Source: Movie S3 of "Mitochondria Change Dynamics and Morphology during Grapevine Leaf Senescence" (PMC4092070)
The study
The authors made grapevine plants (Vitis vinifera) stably expressing GFP targeted to mitochondria (β-GFP). They examine the organelles by confocal microscopy in leaves of different ages, in leaves given a high dose of the cytokinin BA (100 µM, 12 days), and, with a dye, in cultured cells.

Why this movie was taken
It is the untreated control for the cytokinin experiment, paired with a movie of a BA-treated leaf. It shows living leaf tissue from a hydroponically grown plant; the text says mitochondrial movement was measured in leaf epidermal cells of stem cuttings. Green is mitochondria-targeted GFP. The paper does not say what the red signal is; chlorophyll autofluorescence is likely but unconfirmed. Single panel, no labels, clock or scale bar in the frames shown. 30 frames, one every 1.6 s, about 48 s of real time; playback at 7.5 frames/s is 12x normal speed. Pixel scale is not given.

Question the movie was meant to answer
What do mitochondria look like in an untreated leaf, how are they arranged, and how, if at all, do they move or change shape over less than a minute?

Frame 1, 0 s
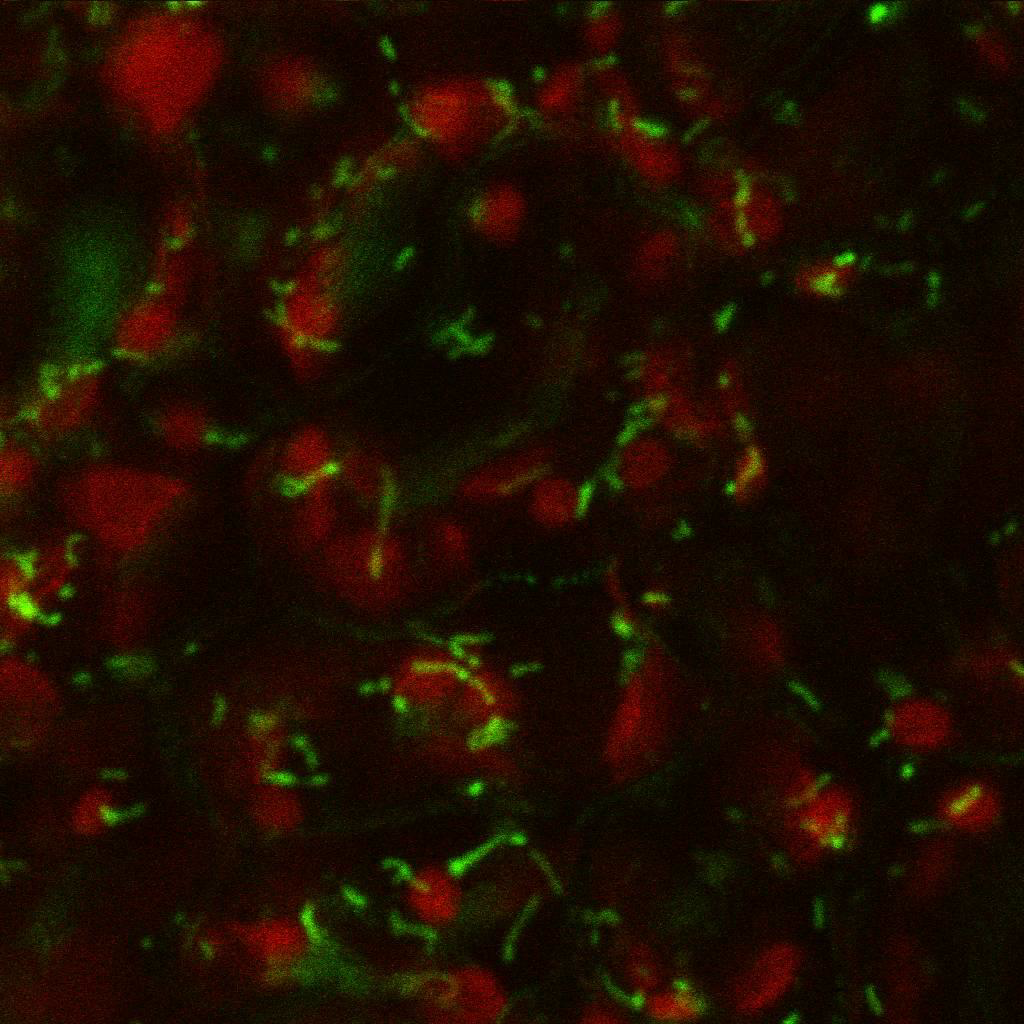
Each cell in this living leaf keeps its mitochondria in a thin layer of cytoplasm squeezed between the wall and a large vacuole, or in strands crossing the vacuole. In other plant cells, myosin motors pull mitochondria along actin filaments, while fission and fusion set their length and let them mix contents. This untreated leaf gives the baseline for asking whether prolonged high cytokinin changes that balance or the organelles' movement.

At this moment the targeted GFP shows discrete organelles rather than one continuous network: roughly 130 resolved objects, mostly dots and short rods, with about a fifth drawn out into threads more than three times longer than wide. Plant mitochondria are typically discrete because fission is thought to predominate over fusion (PMC13123921), so this need not mean stress. One branched group could be a joined mitochondrion or several lying against each other; a single optical section cannot separate these. A row of small dots continues a faint cell outline, so it may be wall signal rather than mitochondria in a cytoplasmic strand.

Many mitochondria lie against or across the rounded bodies, which are probably chloroplasts seen by their chlorophyll, though the signal is unconfirmed. About 45% of the GFP objects touch one, roughly twice the share expected from random placement. Such closeness would suit metabolite exchange during photosynthesis and photorespiration, but it may simply reflect crowding in scarce cytoplasm, and overlap in projection is not contact. Other mitochondria sit well away from these bodies, so the association is not obligatory. Whether any are travelling, tethered, dividing or fusing must come from later frames.

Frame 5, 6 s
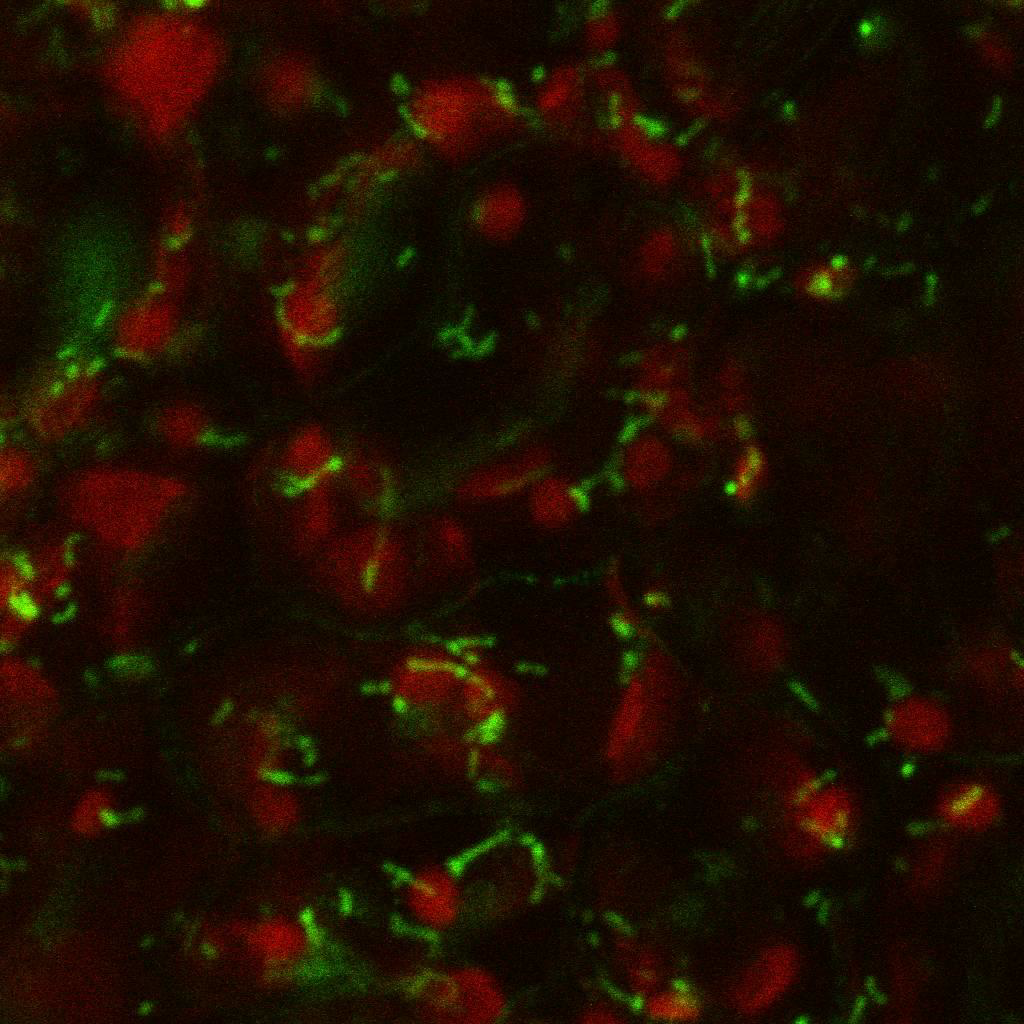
Individual mitochondria travel in bursts while most of the population and the probable chloroplasts hold their places, so this is selective transport rather than drift of the leaf or bulk flow of cytoplasm; about three quarters still overlap where they began. One short mitochondrion moves more than its own length in the first 1.6 s, then slows beside another near a chloroplast-like body. A second jumps toward a similar body, lingers, and fades from view, perhaps by leaving the focal plane. Such stop-and-go motion fits intermittent myosin pulling on actin, though neither is labelled.

The compact end of a bright, nearly fixed mitochondrion behaves as a separate unit. It parts from the rod at 2–5 s while two thin threads swing up and cross beneath it, rides at the end of one thread, then bends back toward the rod so that the whole group forms an arc around a faint body at 6 s. A small mitochondrion that merely lay against the rod would explain this; so would division followed by joining to a thread, but without evidence of mixed contents they may only be touching.

The branched group flexes slightly without separating, so it may be joined or held together. The row of small dots has not moved, which favours wall signal over a transport track.

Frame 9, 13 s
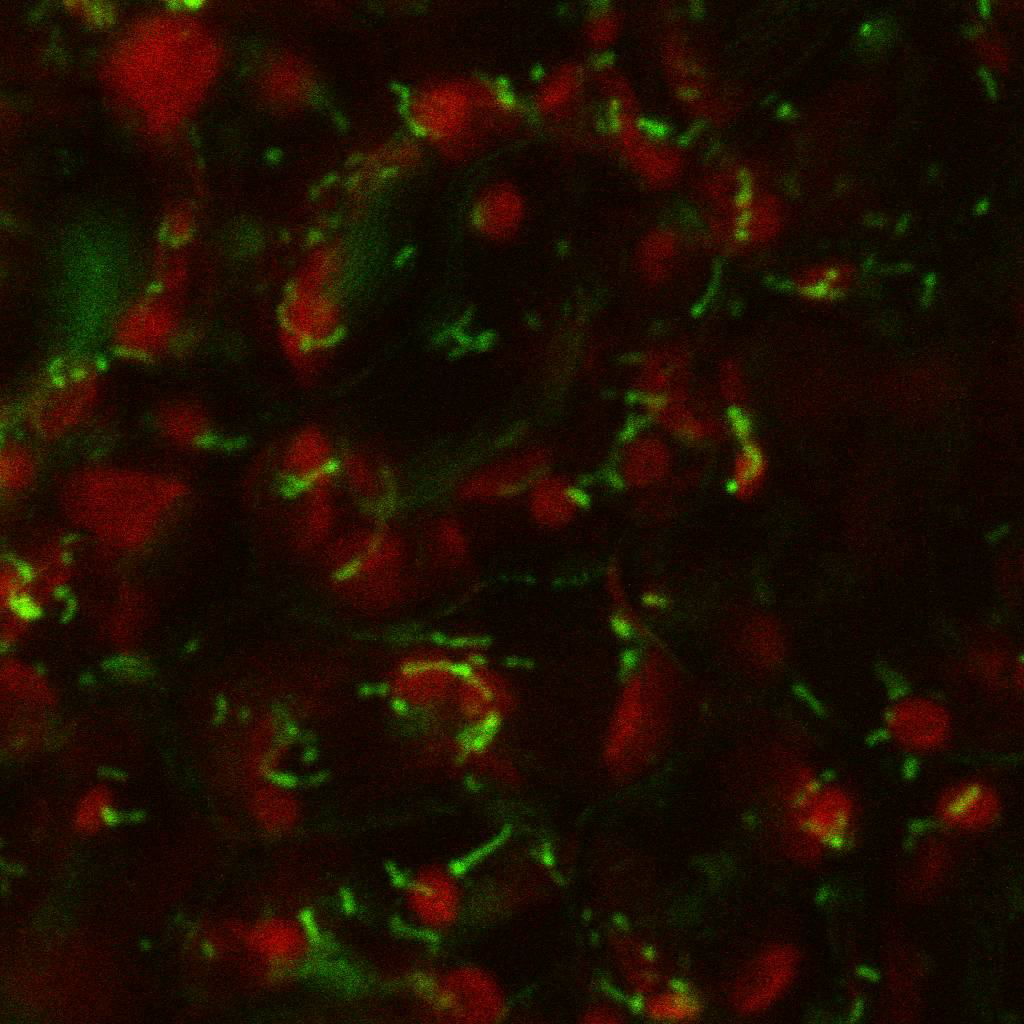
Mitochondrial contacts are being remade within seconds, while most of the organelles and probable chloroplasts stay put. The end-to-end arc comes apart by 8 s: the bright mitochondrion remains almost fixed, while its former compact end stays with the thin threads as they shorten, fold and begin to fade by 13 s. That favours transient alignment over fusion across the arc.

Elsewhere, a thin mitochondrion swings and lengthens toward a small, brighter one, which edges closer; they meet by 11 s and shift together as a continuous curved thread at 13 s. The small one remains recognisable as an end about twice as bright as the thread, so the GFP has not evened out. Attachment end to end is therefore at least as likely as fusion, although unequal focus could also keep one end brighter. Two small mitochondria nearby leave their positions within 1.6 s, consistent with fast transport or loss from focus.

A long mitochondrion lying across a chloroplast-like body swings its free tip aside between 11 and 13 s while its other end stays at the edge of the large cell, as if held there. The branched group keeps its connections, and the row of dots remains fixed, further supporting wall signal.

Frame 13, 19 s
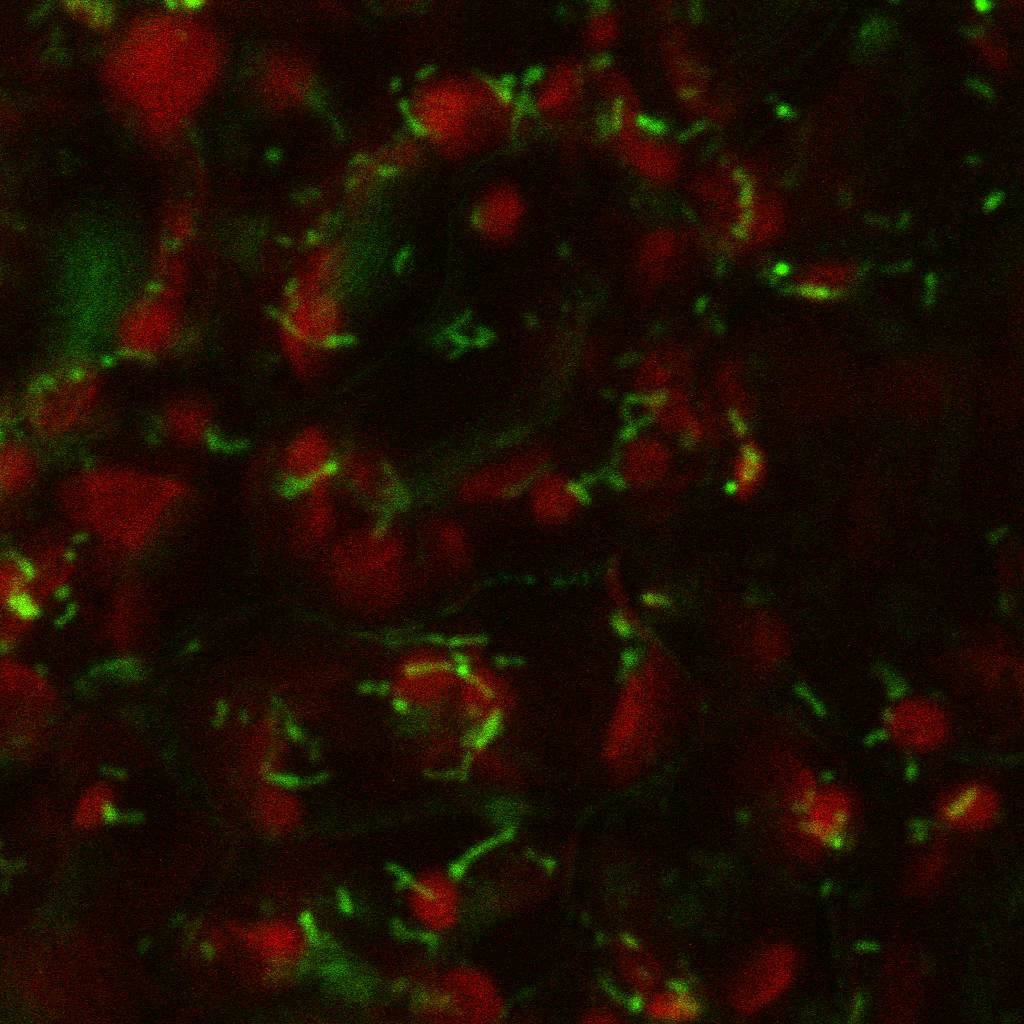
Two mitochondria are withdrawn from chloroplast-like bodies and moved off in a set direction. The thick pair beside one body at 13 s draws apart; by 16 s a slender rod has pulled away, leaving a short piece behind. Division under tension would produce this, but so would two overlapping mitochondria sliding apart, since no constriction is resolved. The rod then travels about its own length in 1.6 s and lies parallel to another thread, perhaps on a shared actin track. At 19 s both rods are gone, and a bright, compact mitochondrion has appeared beside a spindle-shaped body a similar step farther along the curve, so the rod may have run on to there.

Where the parallel thread ended, a small bright mitochondrion remains, at the place of the one the thread had met. The thread probably slid off or left focus without having fused with it, although division at the junction remains possible.

Meanwhile the long mitochondrion lying across another chloroplast-like body is drawn off it: its tip retreats by about five mitochondrial widths between 14 and 19 s, toward the end held at the edge of the large cell. A beaded row over a further body looks almost smooth at 18 s but is kinked and uneven again at 19 s, which suits several aligned mitochondria or one changing shape. The branched group outlasts all this rearrangement, so stable and mobile mitochondria coexist within this small area.

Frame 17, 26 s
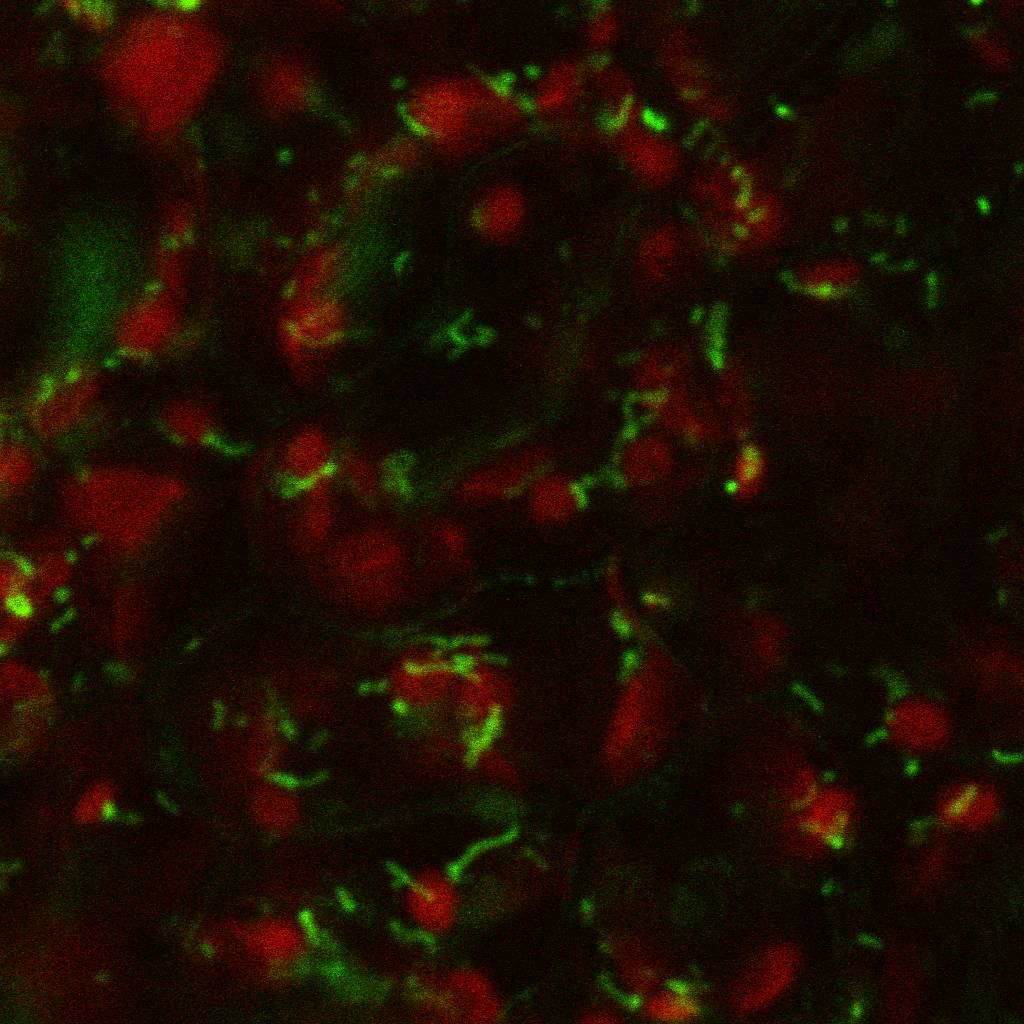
Mitochondria are now moving in sequence along one curved path, the best evidence so far for a shared track. The compact, bright mitochondrion beside the spindle-shaped, chloroplast-like body looks longer at 21 s, perhaps by tilting into the focal plane. At 22 s a thread bends away from that body toward two small, slow mitochondria. By 24 s several pieces follow the same bend, and at 26 s a thick rod lies beyond it, brightest at its leading end. They retrace, in the opposite direction, the stretch that the slender rod covered at 16–18 s. Myosin-driven travel along actin probably explains this, since neighbouring organelles stay put; two-way use would need filaments of opposite polarity or a switch between tracks. The pieces cannot be matched with certainty between frames, so the rod may be one mitochondrion or several that have closed up; fusion is not shown.

In the beaded row over another chloroplast-like body, the middle piece tilts out of line at 24 s and lies clearly apart by 26 s. This is what several short mitochondria lined up end to end would do, although division is possible.

The long mitochondrion drawn off its chloroplast-like body gathers from 21 s into a compact, looped mass at the edge of the large cell and edges on the same way. The branched group and the chain beside nearby chloroplast-like bodies persist, so anchorage and transport still coexist.

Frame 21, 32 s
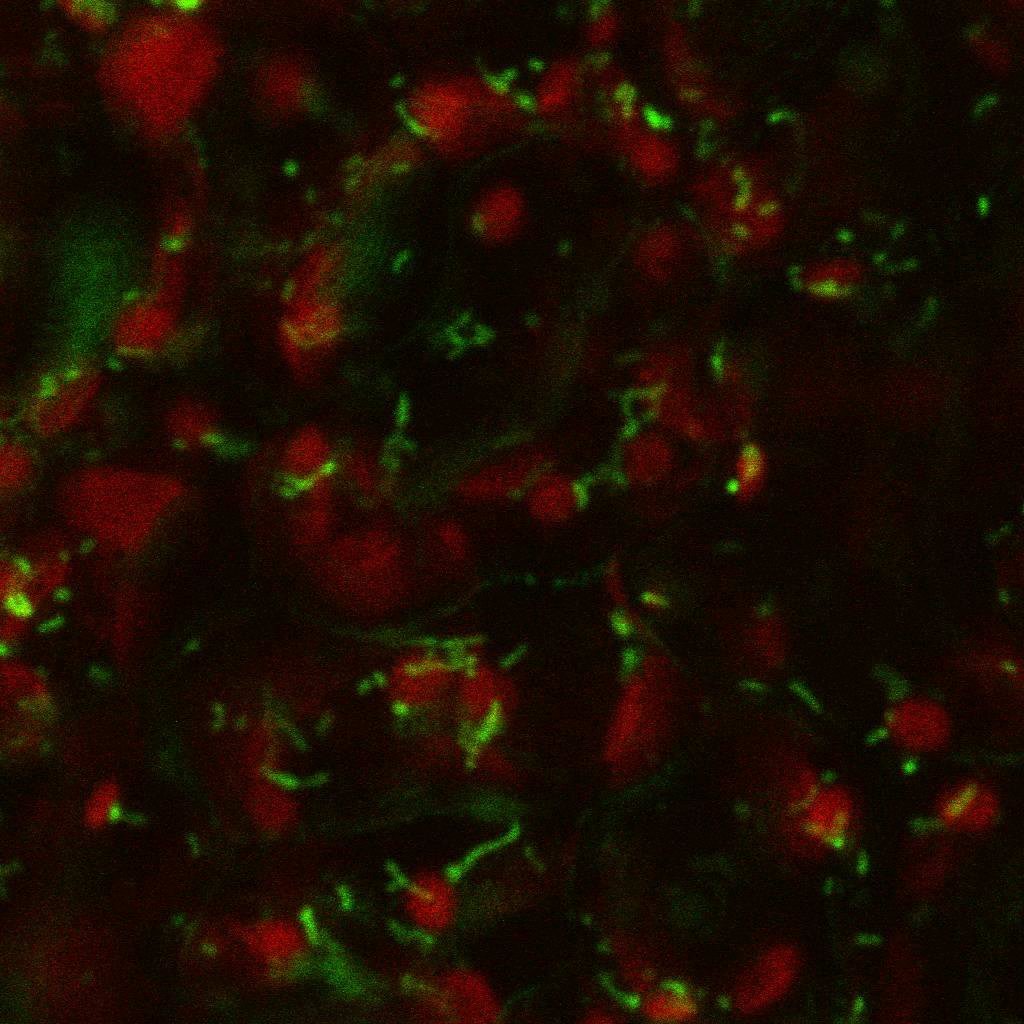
The mitochondrion, or tight cluster, that had gathered at the edge of the large cell is now being drawn out on its far side. The looped mass opens at 27 s, still edging away from the body it left, and sends out a short arm at 29 s. The arm lengthens at 30 s while the mass behind it stays put, and by 32 s it is a brighter rod joined to this base only by a faint link. Withdrawal, gathering and extension all run the same way, so pulling by motors along one track would explain the whole passage. Division could follow, but a continuous link is unresolved, and a separate mitochondrion sliding out of the cluster fits too.

The thick rod that travelled the curved path has stalled. Its leading end barely advances after 29 s while the trailing part thins and fades, leaving a short rod. This favours several mitochondria bunched together over a single fused one, though tilt out of focus could mimic it.

A rod beside a chloroplast-like cluster pivots outward at 30–32 s. The branched group persists, now nearly closing a loop.

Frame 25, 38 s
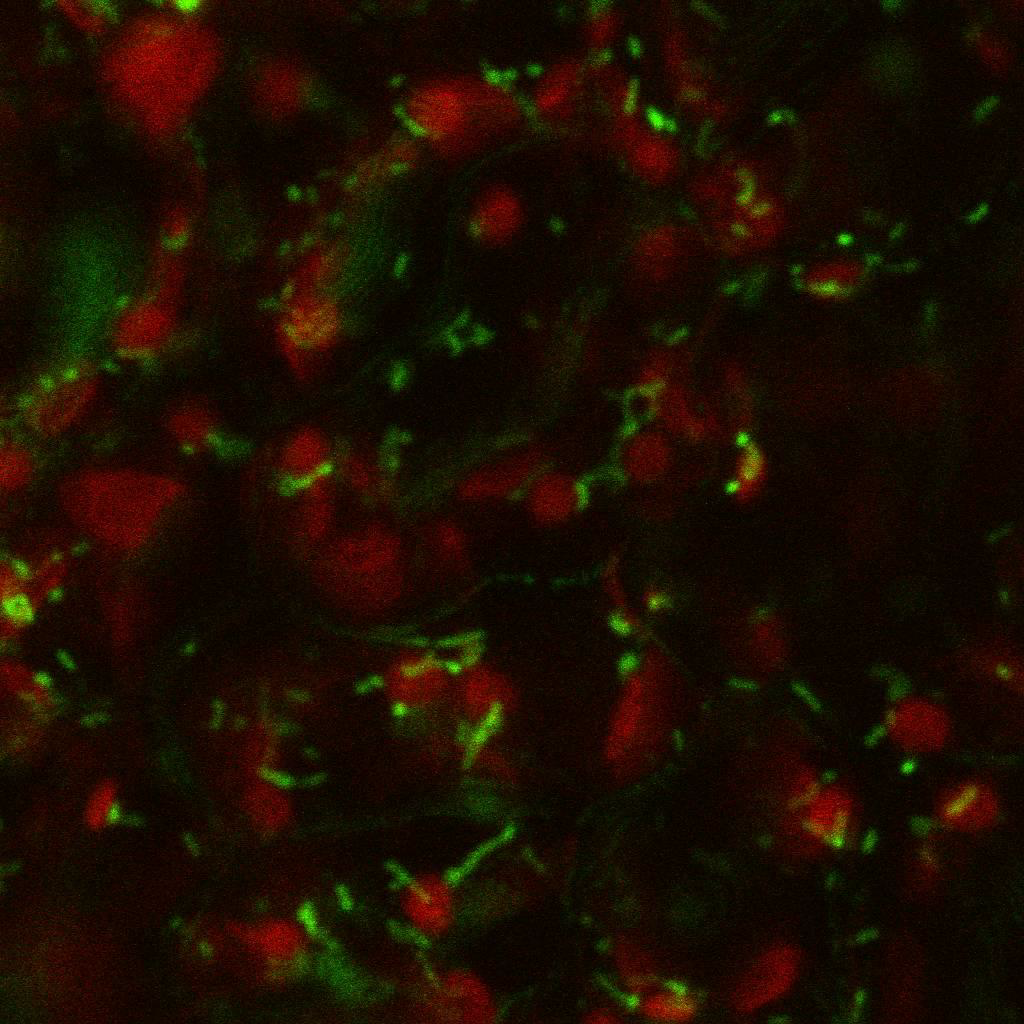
The mitochondrion drawn out at the edge of the large cell has parted from its base: by 34 s a clear gap lies where the faint link was, and the freed piece then shortens into a compact body and stays put to 38 s. Motor pulling ended by division would give this order, but so would a separate mitochondrion sliding free. The shortening could be recoil after tension is released, or tilt.

In open cytoplasm to the side of the fixed dotted row, a probable single mitochondrion covers more than its length per frame in one direction from 32 to 35 s, then is lost, as expected of a motor-driven run. Another rod, beside the looped threads over a chloroplast-like cluster, swings end over end, touches them at 37 s and is no longer distinct at 38 s: possible fusion, overlap or loss of focus. New small mitochondria also appear near other chloroplast-like bodies, while the branched group remains anchored.

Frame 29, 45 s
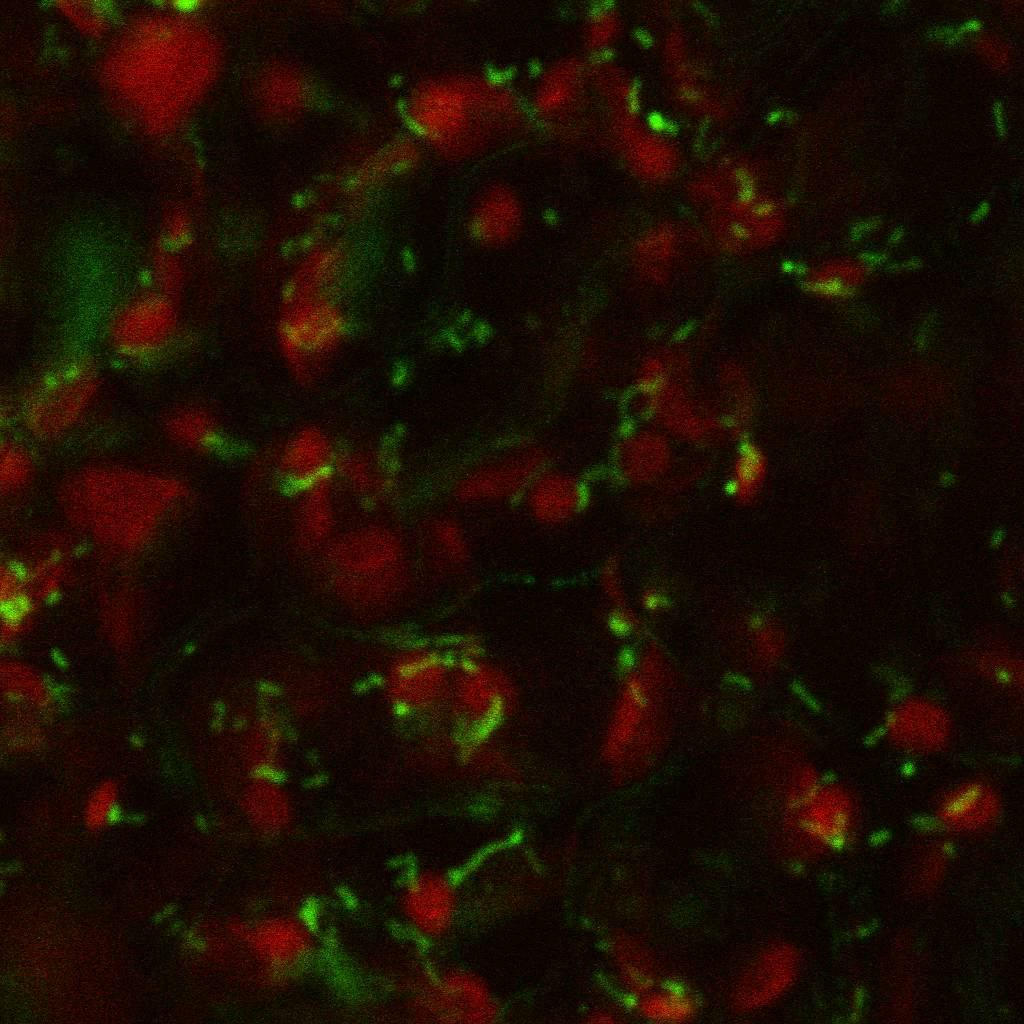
A thread-like mitochondrion over a chloroplast-like body in the large cell separates into two. Its bright and dim halves are linked only by a still dimmer bridge at 38–42 s, and a clear gap lies between them at 43–45 s. The bright part slides away by about a quarter of its length as the gap opens, while the dim part stays. Scission by the division machinery, probably dynamin-related proteins, would fit. So would two mitochondria of unequal brightness that had lain end to end and now part, and the brightness step at the junction before separation makes that at least as likely.

On the nearby pair of chloroplast-like bodies, the looped threads open into a row of short pieces, while the bright rod below them bends into a hook and its faint extension stays near its place. The branched group also now shows gaps but has not dispersed, which favours clustered mitochondria over the single joined one I had allowed for; it has also dimmed somewhat more than the field, so slipping out of focus may contribute. Elsewhere, a short rod that lay beside the tapered chloroplast-like body is replaced by one over the body at 45 s, probably the same mitochondrion after a run of more than its own length.

